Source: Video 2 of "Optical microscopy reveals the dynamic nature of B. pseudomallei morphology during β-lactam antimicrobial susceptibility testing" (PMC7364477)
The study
The authors use automated optical screening to film live B. pseudomallei strains, resistant and susceptible, in broth with or without amoxicillin-clavulanic acid, ceftazidime or imipenem, and follow cell shape, cell length and growth.

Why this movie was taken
It is the no-drug control for strain 724644 (a human isolate, USA, 2012), in cation-adjusted Mueller Hinton broth at 35 °C in a well of a 96-well plate. Single panel, greyscale oCelloScope images with no fluorescent marker described; bacteria are seen by contrast against the background. Each frame comes from a stack of 10 images on a tilted image plane. The printed clock runs from 00:03 to 27:41 (hh:mm), about 16 min per distinct frame. No scale bar is visible.

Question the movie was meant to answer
How do cells of this strain look, grow and distribute themselves in the field over time when no antibiotic is present?

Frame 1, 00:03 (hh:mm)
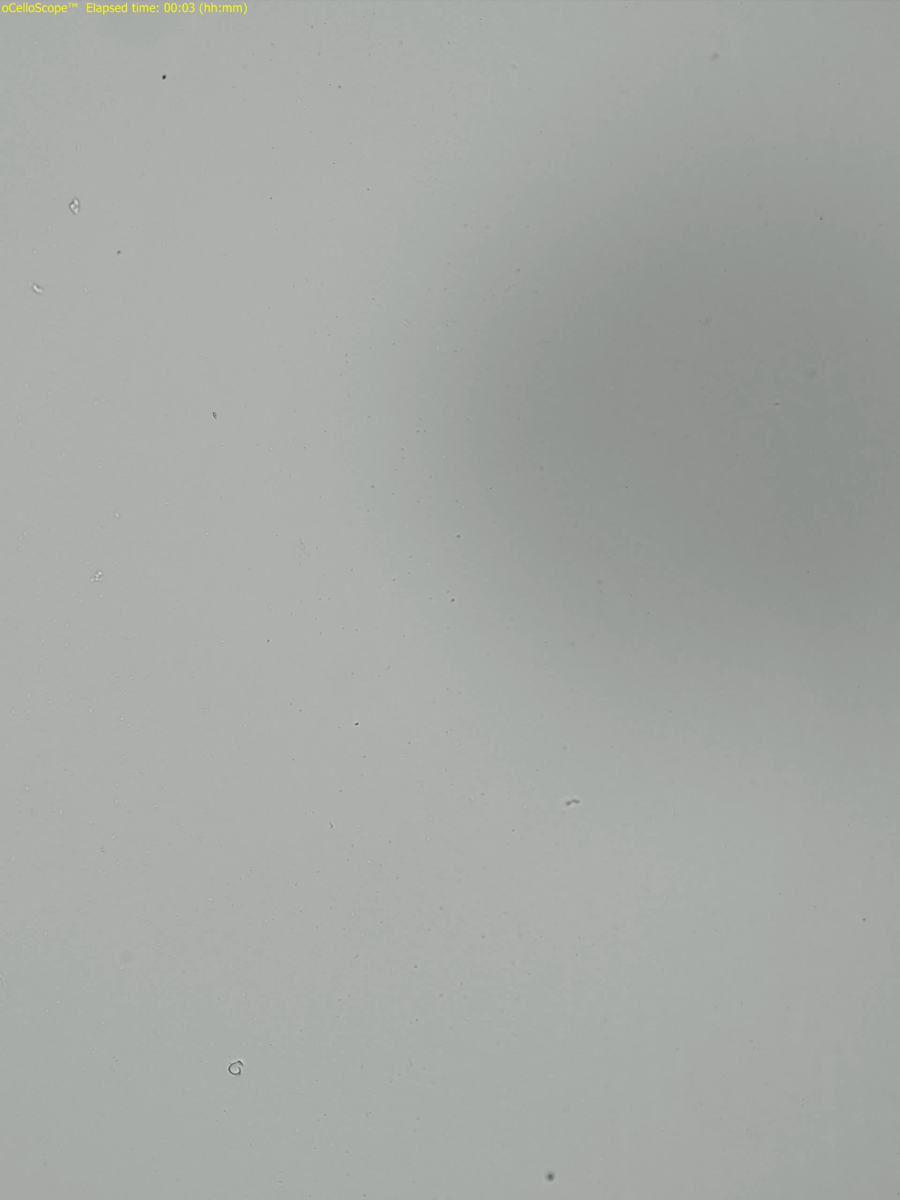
*Burkholderia pseudomallei*, the Gram-negative soil bacterium that causes melioidosis, grows as a short, usually flagellated rod. Each cell takes up nutrients from the broth, inserts new peptidoglycan to lengthen its side wall, then switches wall synthesis to midcell to build a septum and split in two. Penicillin-binding proteins carry out the cross-linking, and these are the enzymes β-lactams block. In Gram-negative rods generally, inhibiting the septal enzyme PBP3 gives filaments, while inhibiting PBP2, which serves elongation, gives rounded cells. This well contains no drug, so it should show strain 724644's own cell length, growth rate and distribution, the baseline against which drug-induced shapes can be judged.

Three minutes in, the population is a sparse inoculum: tiny, separate specks are scattered through the broth, with no filaments, chains or microcolonies. Many specks are probably single cells or pairs, but they are too small here to separate reliably from particles or to show septa. The few larger, irregular or ring-like bodies are more likely debris or carried-over clumps than growth, and the broad shadow is too diffuse to be read as dense bacteria. The cells have probably just entered lag phase, retooling their metabolism for fresh 35 °C broth; one frame cannot show division or swimming.

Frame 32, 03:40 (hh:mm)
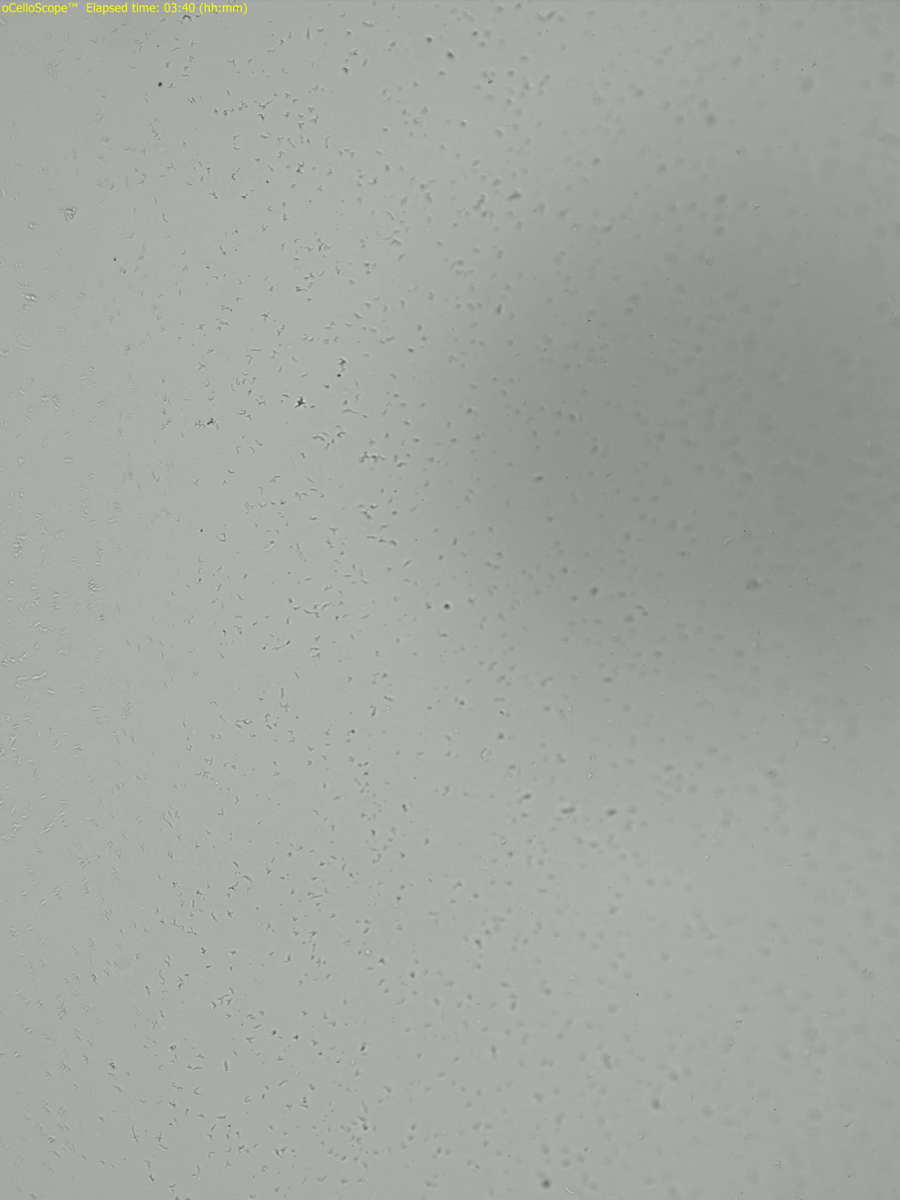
The population has left lag phase and is multiplying: the cells are lengthening, dividing and staying close to where they were born. In the first two hours the main change is arrival. Visible specks in the sharper zone rise about eightfold, from roughly 60 to 490, while each stays nearly the same size, so settling of cells from the broth explains most of that rise better than division. Some settled cells are already lengthening between about 01:20 and 02:00, so lag is probably shorter than two hours.

From about 02:40 growth in place takes over. At settled sites the dark material roughly doubles every 50 to 60 minutes, as expected when wall synthesis and division speed up; this is an optical estimate, not a cell count. Where focus is sharpest, the cells are now short rods, many in pairs, angled V shapes or small branched groups at fixed positions, so chance collisions explain them poorly. Daughters probably stay attached briefly after septation and then pivot apart.

No long filaments are evident, so septation appears to keep pace with elongation. The rounded blobs across the shadowed side are probably the same rods out of focus on the tilted plane, not wall-deficient cells.

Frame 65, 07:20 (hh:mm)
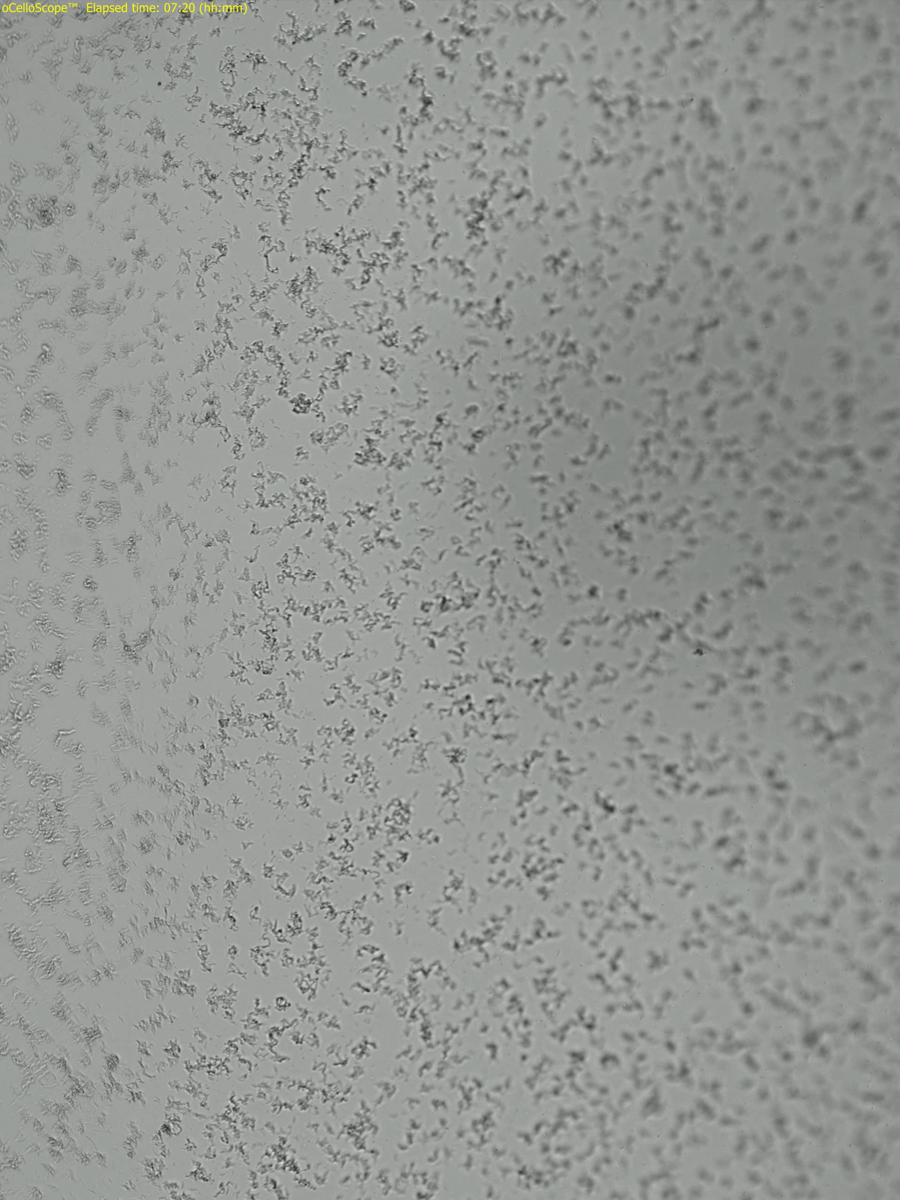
The population is now in sustained growth, and most settled founders have become microcolonies. Rods that were single or paired at 03:40 first become short, bent strings, then branched clusters. Dark material at settled sites keeps doubling about once an hour until at least 05:40, and the largest clusters hold their positions as they thicken, which strengthens the case for division in place over swimming cells colliding. The colonies cover about 5% of the sharper zone at 03:40 and nearly 30% at 07:20.

Spreading slows in the last 40 minutes, as daughters meet neighbours or pile above one another. Over the last hour the clear broth between clusters also begins to dim by about 4%, which may be the first sign of free cells multiplying overhead, though a small lighting change could do the same.

The microcolonies are open and angular rather than smooth discs. Daughters probably stay joined at their poles after septation, then buckle or pivot as they lengthen. Some neighbouring clusters now touch, while clear-looking gaps remain between others.

Sharply focused clusters still appear built of short rods. The winding strings are probably chains of divided cells rather than drug-like filaments, although septa cannot be resolved. Growth across the out-of-focus regions suggests that the whole field is multiplying.

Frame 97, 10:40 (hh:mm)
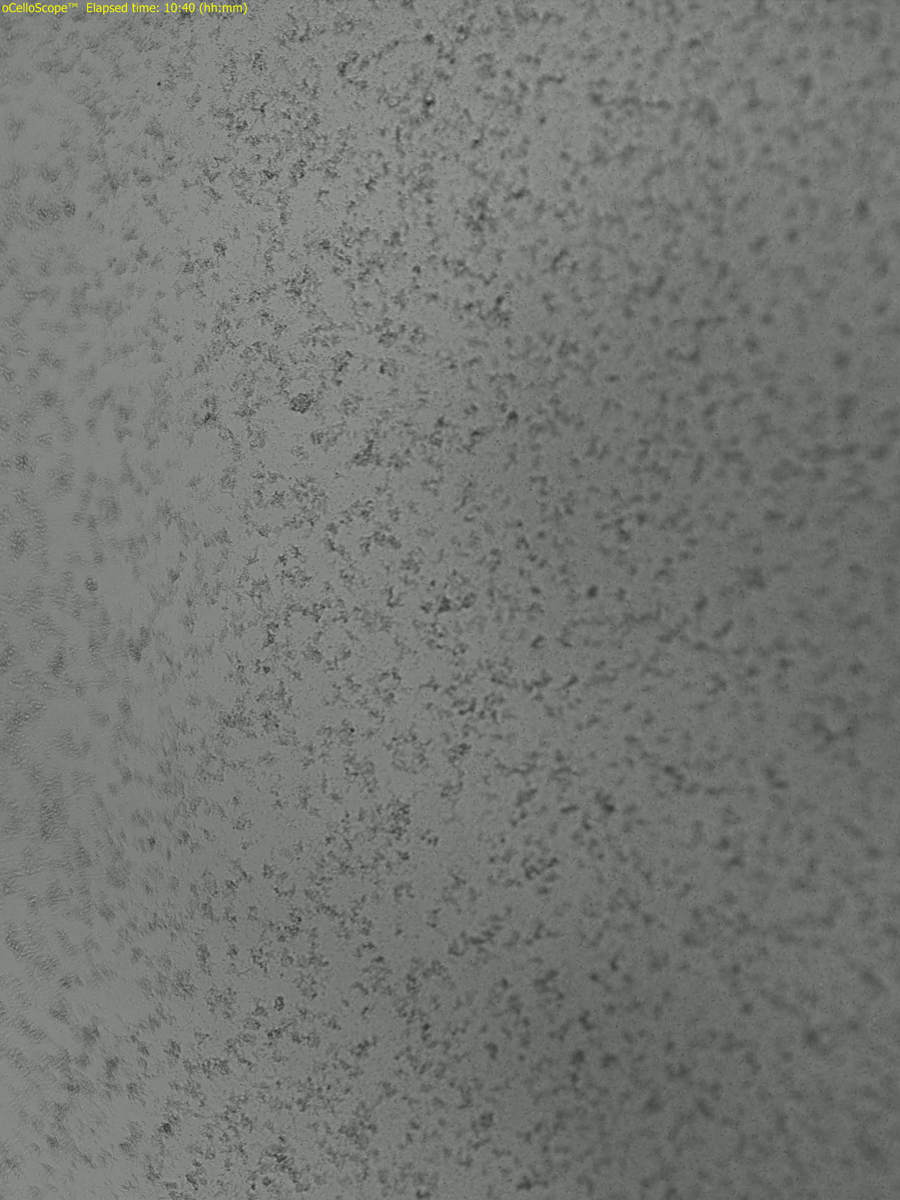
The population's growth has probably shifted from the settled microcolonies into the broth. The microcolonies hold their positions and gain only a little area, stopping at about 08:20 to 08:40, while the whole field keeps dimming. The dimming continues from before 07:20; most of the roughly 20% loss comes by 08:40, well before any grain is obvious. From about 09:40 a fine, cell-sized grain then fills the spaces between colonies, and its detail changes from one time point to the next, as moving cells would make it do. Free daughter cells multiplying in suspension explain both signs, because they scatter light and veil the colonies below. *B. pseudomallei* is generally motile, so swimming could carry cells off the colonies, but no individual departure can be followed at this frame interval. A lighting or exposure change could explain the dimming alone; the new grain and falling contrast fit turbidity better.

Many fine strings now look shorter and broken. Chains may be separating into rods, but veiling could also hide their thin links. The colonies' fading is therefore not evidence of lysis. Their stalled spread could reflect crowding or local nutrient and oxygen depletion. No long filaments or swollen cells are evident, although single-cell shape is now harder to judge.

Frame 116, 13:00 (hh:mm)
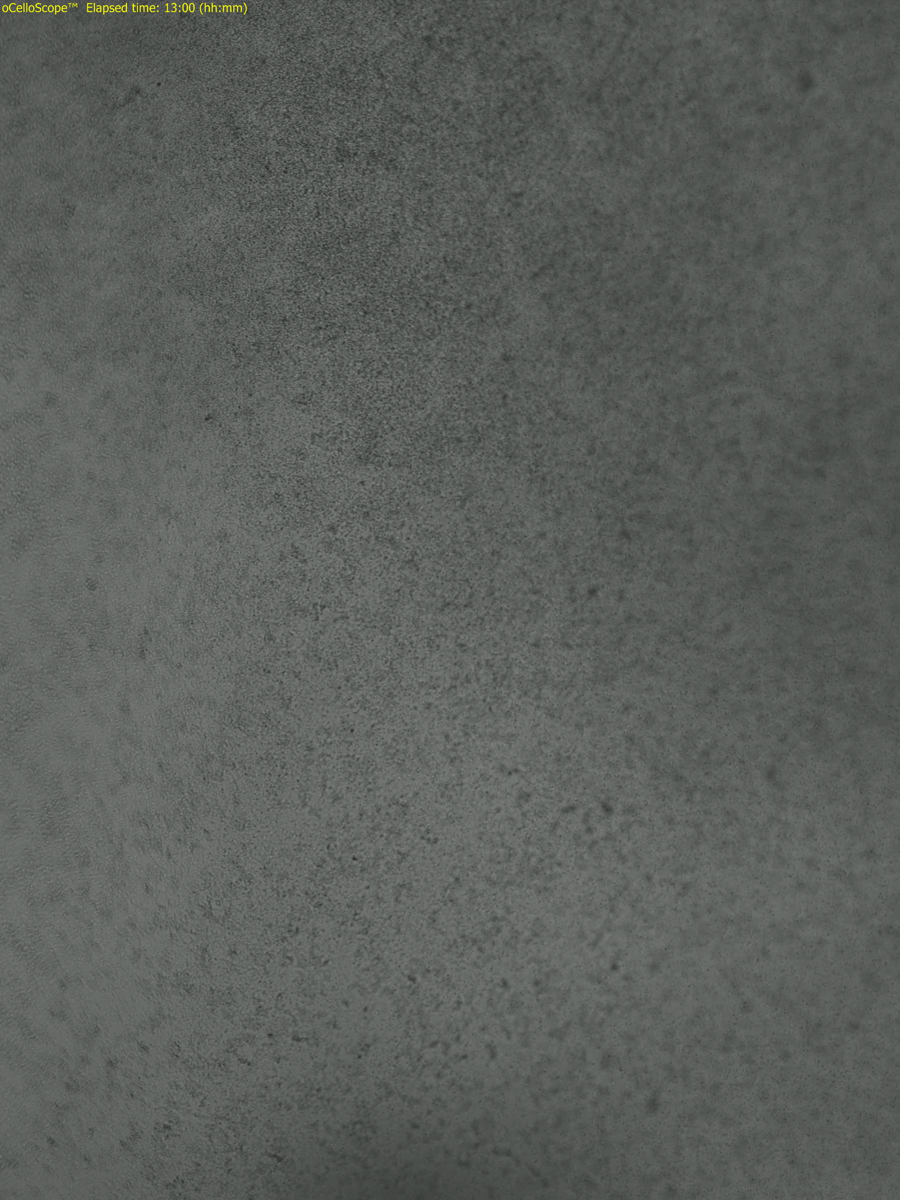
The population is now filling the broth and the gaps between its microcolonies, changing from separate clusters into a dense, nearly continuous suspension. The clusters lose definition gradually until about 11:20, and by 12:00 most have merged visually into a fine, cell-sized grain. The field goes on darkening to the end of the interval, so cell mass is probably still rising. Much of the grain rearranges completely within 20 minutes, as swimming or drifting cells would, while a second part stays fixed and belongs to settled cells.

A few compact clusters remain plain at the same sites, and most others still leave a faint imprint where they grew. That argues against a shift of the well or gross refocusing, and favours veiling and infilling over wholesale dispersal of the colonies, although looser ones may have shed cells. No departures or lysis can be seen.

Density is now uneven: grain is thickest toward the top, and diffuse dark patches near the bottom change shape and place between frames. Drifting clouds of motile cells are one explanation. *B. pseudomallei* forms surface pellicles in static culture (PMC5524735), so oxygen-seeking cells or an early pellicle overhead are possible, though uneven lighting could contribute. No long filaments stand out, but cell length can no longer be judged reliably.

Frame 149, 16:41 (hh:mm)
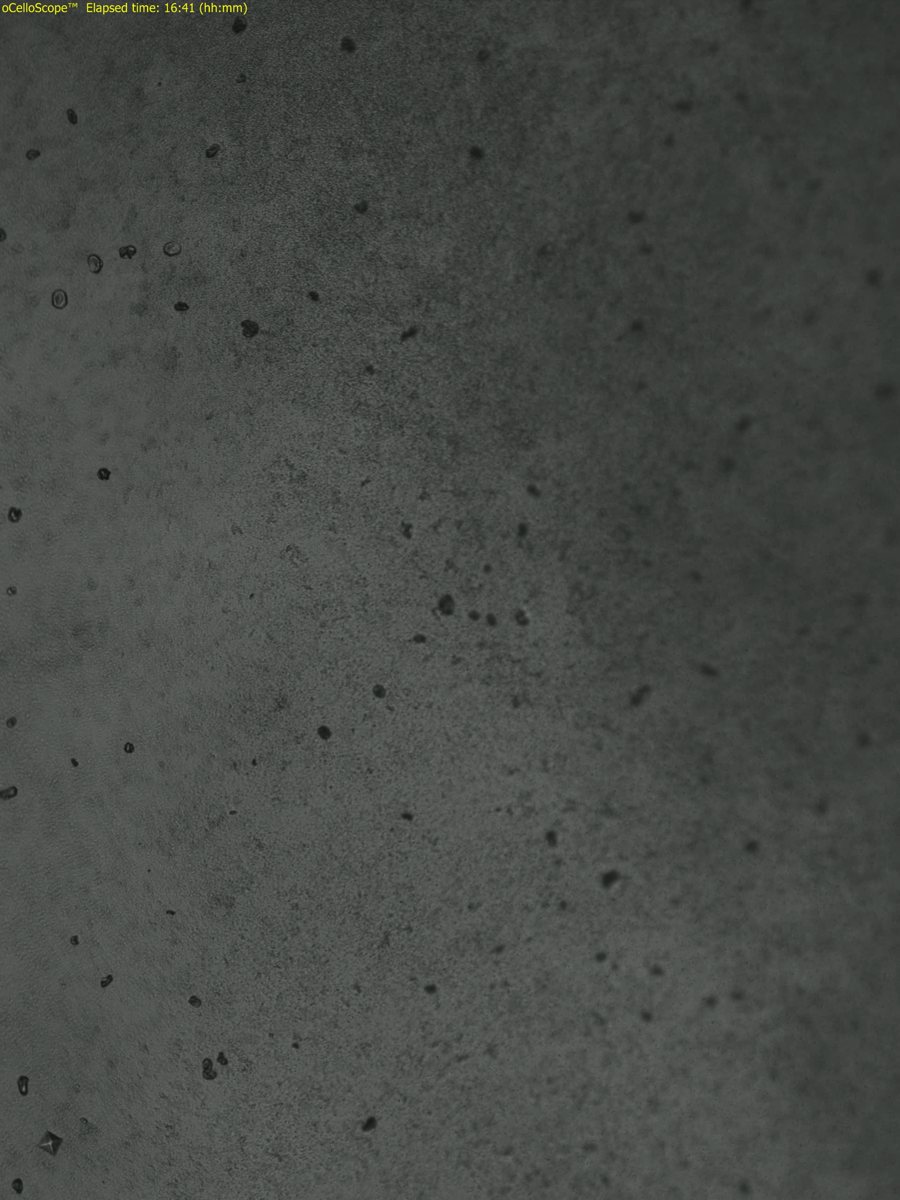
The culture has probably entered stationary phase, and its chemistry now appears to be precipitating mineral. Compact bodies far larger than the surrounding rods first show as a few specks at about 14:01, are scattered across the field by 14:41, and number more than 60 by 15:21, with few added later. One near the lower left grows from a tiny square into a faceted bipyramid with a crossed face and is full-sized by 15:21. The others, oval or ring-like, still enlarge slowly at 16:41. Fixed sites, flat faces and such fast, nearly simultaneous appearance make crystals a better explanation than swollen cells or new microcolonies.

Calcium oxalate is my best guess. In other work, *Burkholderia* species secrete oxalate under quorum-sensing control, which offsets the ammonia they release (PMC5028181) from burning amino acids (PMC8546246); this broth supplies both amino acids and added calcium. Another well of this study that grew dense made similar bodies from about 13 hours, so they go with dense growth rather than with this well alone. Struvite or another salt remains possible without chemical analysis.

The field darkens strongly until about 15:00, then nearly levels off as the crystals grow, while the cell-sized grain persists; there is no population collapse. The dark patch at the bottom has gone and a diffuse one has spread along the right, consistent with shifting suspended cells or pellicle, though lighting could contribute.

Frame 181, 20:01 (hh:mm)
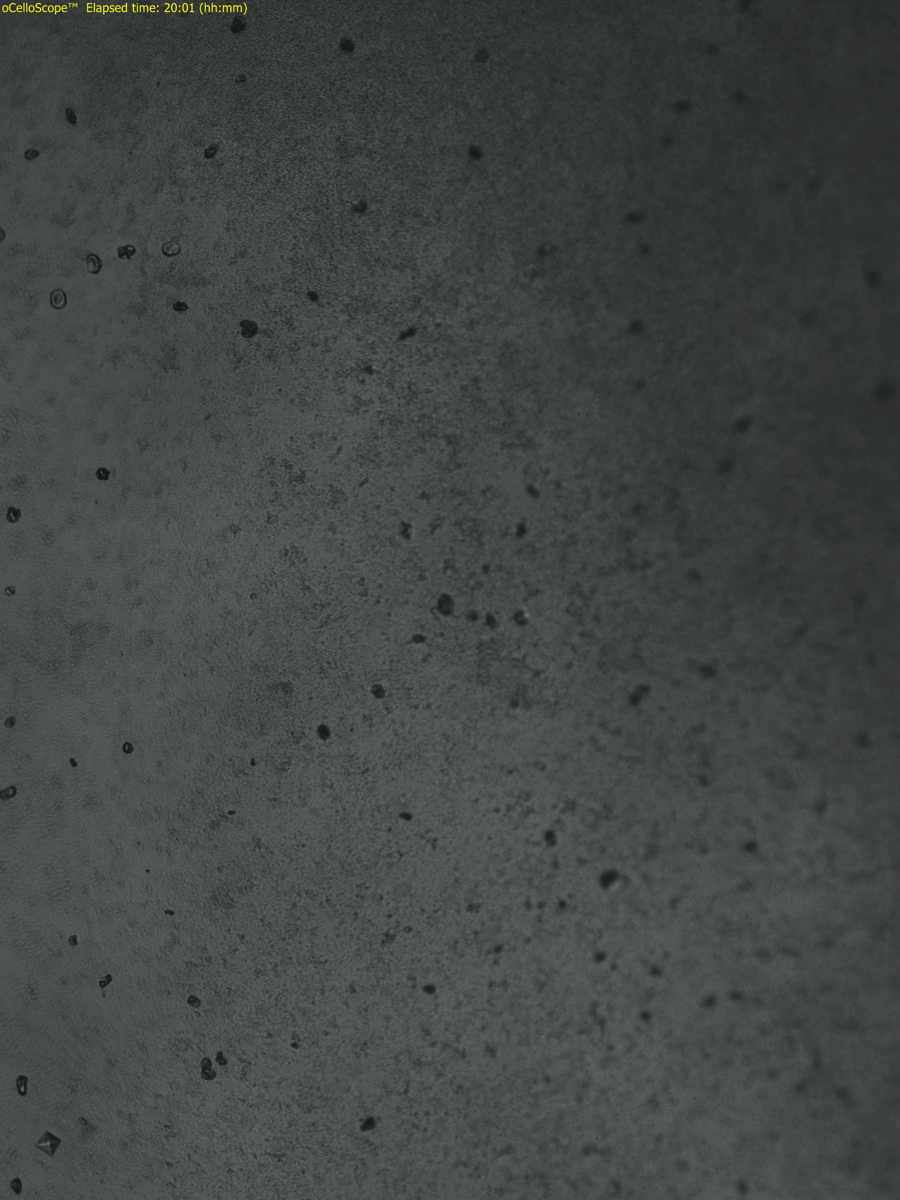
The culture remains in stationary phase, with little further darkening and no sign of population collapse, but its cells are not static: part of the suspension appears to be settling. The grain that rearranges between time points weakens, while the part of the pattern that stays fixed grows stronger. Small clumps gain contrast, most clearly toward the lower right. Most of them do not lie where the microcolonies of 08:20 grew, so freshly settled or aggregating cells, perhaps an early biofilm on the well floor, explain them better than old colonies uncovered by a thinning veil. Cells that stop swimming as nutrients and oxygen run short would do this; the frames cannot show why they stopped.

The mineral finishes growing. The oval and ring-like bodies enlarge by roughly a tenth, then level off at about 19:00, while the faceted body keeps its size and outline throughout. This fits crystals that stop growing once the dissolved salts fall toward saturation.

The diffuse shade deepens toward the upper right and lifts slightly at the lower right. Redistributed cells, a surface pellicle or changing light through the well could each cause that. No filaments stand out, but individual rods remain unmeasurable.

